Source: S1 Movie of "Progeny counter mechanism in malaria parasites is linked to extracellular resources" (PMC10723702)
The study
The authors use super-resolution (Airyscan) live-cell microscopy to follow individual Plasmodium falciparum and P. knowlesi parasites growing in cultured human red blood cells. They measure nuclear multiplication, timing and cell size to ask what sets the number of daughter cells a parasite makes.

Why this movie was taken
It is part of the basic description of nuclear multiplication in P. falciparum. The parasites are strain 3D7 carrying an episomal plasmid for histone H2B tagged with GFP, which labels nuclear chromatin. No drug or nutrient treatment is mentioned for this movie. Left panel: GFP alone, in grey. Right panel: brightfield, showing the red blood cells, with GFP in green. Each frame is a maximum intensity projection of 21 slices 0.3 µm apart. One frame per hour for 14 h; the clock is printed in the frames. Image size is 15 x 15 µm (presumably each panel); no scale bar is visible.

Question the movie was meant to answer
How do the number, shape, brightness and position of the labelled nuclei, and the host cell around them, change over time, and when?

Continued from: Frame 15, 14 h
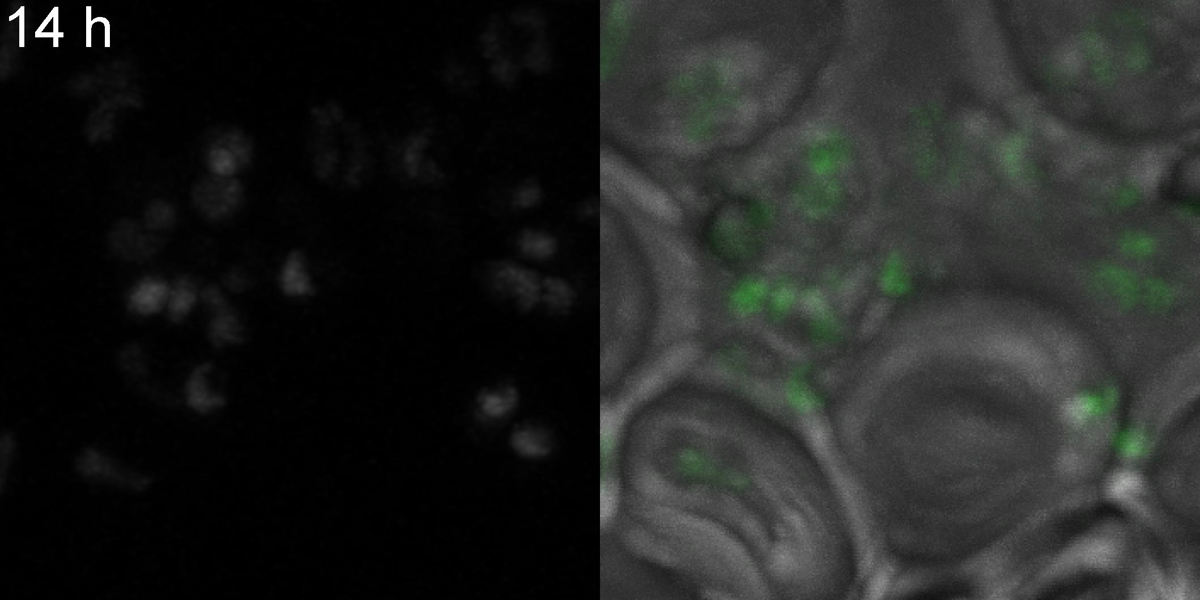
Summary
*P. falciparum* multiplies nuclei within one shared cytoplasm, and other work shows that it cuts out merozoites only at the end. Here the parasite probably began with one nucleus, a compact H2B-GFP mass with a dimmer extension (0 h). It bent into a U (1 h), stretched into two similar masses with a narrow bridge (2 h), and became two arcs around the haemozoin (3-4 h) as their junction thinned. This is probably the first nuclear division. Three unequal patches at 5 h and about five clumps at 6 h fit further, out-of-step divisions, and seam-bounded lobes at 7 h made multiple nuclei very likely. These spread around the digestive vacuole by 9 h. About a dozen or more smaller units were distinguishable at 11 h, and roughly 15-20 rounded nuclei surrounded compact haemozoin at 12 h. The red cell stayed intact and similar in size until 11 h and was closed but some 10-20% smaller in outline at 12 h. It had probably ruptured by 13 h, while many merozoites remained clustered. At 14 h labelled bodies were dispersed and the original host was gone, which supports completed egress. Segmentation is inferred, because no membrane was labelled.

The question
The movie answers partly. The labelled units rose from probably one (0 h) to two (about 2-4 h), three or more (5 h), at least five (6-7 h) and about 15-20 (12 h), but intermediate counts are minimum estimates because lobes and overlapping nuclei look alike. The first division probably fell between 1 and 4 h, about 9-12 h before the host was lost. Shape changed from a compact mass to arcs (3 h), crowded lobes (7 h), discrete rounded bodies (12 h) and partly C-shaped nuclei after rupture. Nuclei stayed around the haemozoin until release. H2B-GFP dimmed to about a quarter of its starting mean by 12 h, while the labelled area grew about fourfold and the summed signal, after an early rise of up to about 30%, returned near its starting level. A similar amount of tag was therefore shared over more nuclear area, and brightness doesn't measure DNA content. The host cell was lost between 12 and 13 h. The 14 h frame shows dispersal, but nearby parasites may contribute, so it cannot give the daughter number.

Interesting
1. Labelled chromatin stayed ragged for hours, then resolved into discrete bodies at 11-12 h. Early nuclei probably stretch and flatten around the vacuole, and late compaction or rounding may make them countable only after most divisions. Moderate confidence: the signal's steep edges match those of a confined nuclear marker in the same study, not its cytoplasmic marker, so leaked histone is an unlikely cause. Image a nuclear-envelope marker, a spindle marker and a DNA dye every few minutes.

2. The host outline drew in by 12 h, before the rim was lost. This may be the host shrinkage that other work places in roughly the last ten minutes before egress (PMC3564835). Low confidence, because neighbours and focus shifted in the same frame. Label the red-cell membrane and vacuole, and image every minute from 11 h.

3. At 14 h labelled bodies touched a red cell's rim and overlay others. Some merozoites may have attached or invaded within the hour after rupture. Low confidence, because overlap looks the same, and the faint outside patches seen before rupture suggest other sources. Label red-cell membranes, image faster, test an invasion inhibitor and follow the bodies to ring stage.

